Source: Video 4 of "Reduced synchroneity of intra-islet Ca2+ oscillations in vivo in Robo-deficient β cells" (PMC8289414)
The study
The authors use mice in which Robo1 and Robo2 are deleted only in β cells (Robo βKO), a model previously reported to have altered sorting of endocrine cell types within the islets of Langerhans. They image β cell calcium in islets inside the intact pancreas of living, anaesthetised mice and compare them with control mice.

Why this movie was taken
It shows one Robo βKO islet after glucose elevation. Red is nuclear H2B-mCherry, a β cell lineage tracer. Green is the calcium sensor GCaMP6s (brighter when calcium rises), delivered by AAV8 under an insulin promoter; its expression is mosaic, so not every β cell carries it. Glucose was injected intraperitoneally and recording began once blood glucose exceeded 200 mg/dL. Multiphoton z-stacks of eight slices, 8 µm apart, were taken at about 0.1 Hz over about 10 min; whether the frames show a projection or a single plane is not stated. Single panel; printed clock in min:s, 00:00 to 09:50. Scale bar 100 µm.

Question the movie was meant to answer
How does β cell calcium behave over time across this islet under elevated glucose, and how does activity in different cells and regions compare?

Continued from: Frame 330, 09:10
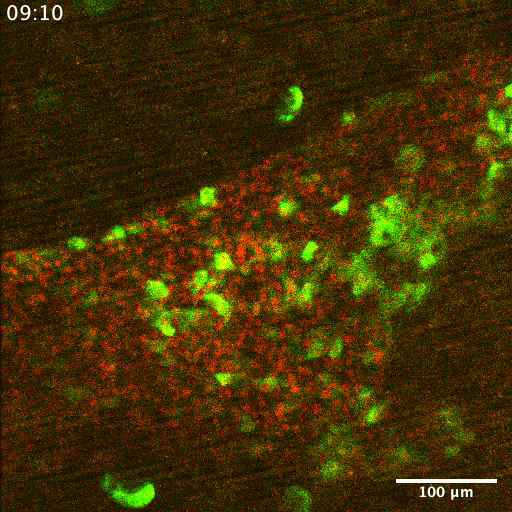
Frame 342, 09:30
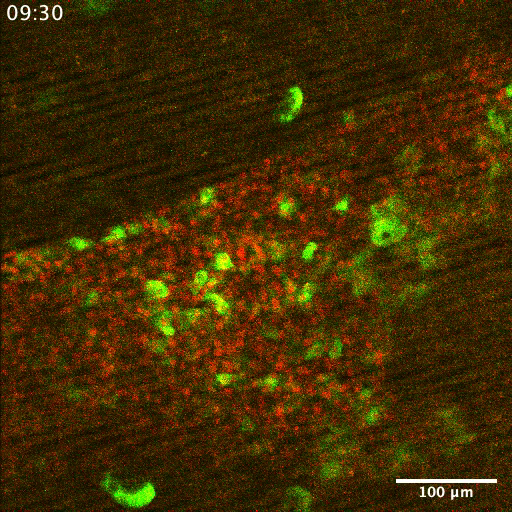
Calcium drops out of the flank as quickly as it rose, so the burst seen at 09:10 was brief. By 09:20, within one sample, GCaMP6s dims in the compact upper-flank cluster, the outer flank, the cells below and the far upper cluster, and all of these fade further by 09:30. Channel closure on repolarisation, followed by calcium extrusion, probably produces this fast-then-slower fall. The ring-shaped profile inside the compact cluster stays bright, as it has throughout, so it does not mark β cells that linger in the active phase.

The centre does not rebound as the flank falls; the upper-edge, paired and several central cells dim with it. The brightest central cell and the inner cells recruited at 05:30 stay moderately bright, while the lower margin's rounded cell dims. Staggered bursts that end in a shared decline fit better than strict alternation between centre and flank. This may be the start of another quiet phase, but the centre is still well above its 07:30 level.

The crescents and nuclei keep their brightness and sharpness, so the loss is a calcium change.

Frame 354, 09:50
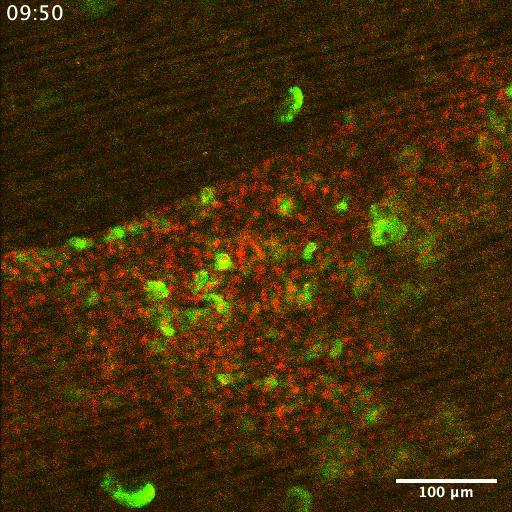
Calcium keeps draining from most of the islet, and no region starts a new burst before recording ends. GCaMP6s fades a little at each sample in the remaining flank cells, the far upper cluster, the upper-edge cells nearer the centre and the lower margin's rounded cell. The brightest central cell and the inner cells recruited at 05:30, including the row along the inner upper edge, dim least and stay moderately bright. This gentle decline probably reflects reopening KATP channels reducing calcium entry, with extrusion clearing the rest. The crescents and nuclei hold steady, so the loss is not bleaching or a depth change.

The fall is still under way 2 min 20 s after the 07:30 low, so its lowest point is not captured and it neither confirms nor contradicts a roughly three-minute rhythm.

Overall, the β cells still respond to glucose, but their local groups join and leave bursts at different times. Sparse coupling under a shared slow drive fits best, though only control islets can show whether Robo loss causes it.

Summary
Glucose metabolism normally closes KATP channels in β cells. The membrane then depolarises, voltage-gated calcium entry follows, and connexin36 gap junctions help align neighbours. In this Robo βKO islet the β cells remained active, but local groups joined and left bursts at different times. GCaMP6s rose across the centre, flank and far upper cluster from 01:30, 10 s after the lower margin. Most groups were high by 02:20, and the flank left first at 02:50 while the lower margin rebounded at 03:00. Most of the islet reached a shared low by 04:30 and restarted at 04:50. At 05:30 a set of inner cells that had barely changed until then joined in. Between 05:50 and 06:20 most of the islet flickered together, high and low in alternate samples. A second, incomplete low at 07:30 ended in a flank rise at 07:50 and a strong joint rise at 08:00. Staggered bursts followed, including a flank burst at 09:10 as the inner islet fell, before a broad decline to 09:50. Sparse coupling under a shared slow drive fits best, but neither was measured directly.

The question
Β cell calcium oscillates under elevated glucose, with regional bursts and partial, changing synchrony. The median correlation between pairs of sensor-bearing sites is about 0.57. It is strongest between sites within 40 µm (mean 0.85) and falls to about 0.3 beyond 300 µm. In the study's control islet sampled the same way (Video 1) the median is about 0.92, and nearly all sites switch on and off within a sample or two. Another Robo βKO islet (Video 6) is as synchronous as that control, at about 0.95, so Robo loss does not always break coordination. Broad shared changes appear here at 01:30, 02:20, 04:50, 06:00–06:20 and 08:00; regional differences show at 02:00, 02:50–03:00, 06:50 and 08:40–09:10. The crescents and the ring-shaped profile in the upper flank hold nearly steady and should not be counted as β cell activity. Nuclei shift by only about 1 µm and keep their sharpness, so the brightness changes are calcium. Mosaic sensor, 10 s sampling and saturation in the brightest cells limit the timing. These movies cannot separate weak coupling from differing intrinsic rhythms, although a review reports that reduced β cell contacts, rather than less connexin36, underlie the lost synchrony in Robo mutants (PMC9048200).

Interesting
1. The restarts at 01:30, 04:50 and 08:00 are a little over three minutes apart, close to the spacing in the control islet. The slow metabolic rhythm may therefore be kept while the alignment of faster bursts is lost. Confidence is moderate, because there are only two intervals and one islet. Longer, faster recordings with an ATP/ADP or glycolytic sensor could test it.

2. About a seventh of the sensor-bearing sites, mostly on the inner side of the islet, changed little until 05:30, joined together, peaked at 09:00 and ended brighter than they began. Neither comparison islet shows such late starters. Confidence is high that they joined late and low on the cause, which could be a higher glucose threshold, local blood supply or poor coupling. Vessel labelling with stepped glucose could test this.

3. The group beyond the lower flank peaked near 03:40, as the islet dimmed, and again from 07:50 to 08:30. It may be a detached or deeper β cell cluster with its own rhythm. Confidence is high that its signal varies, but low on its identity. Insulin, glucagon and connexin36 staining of the same site, plus targeted photostimulation, could test identity and coupling.

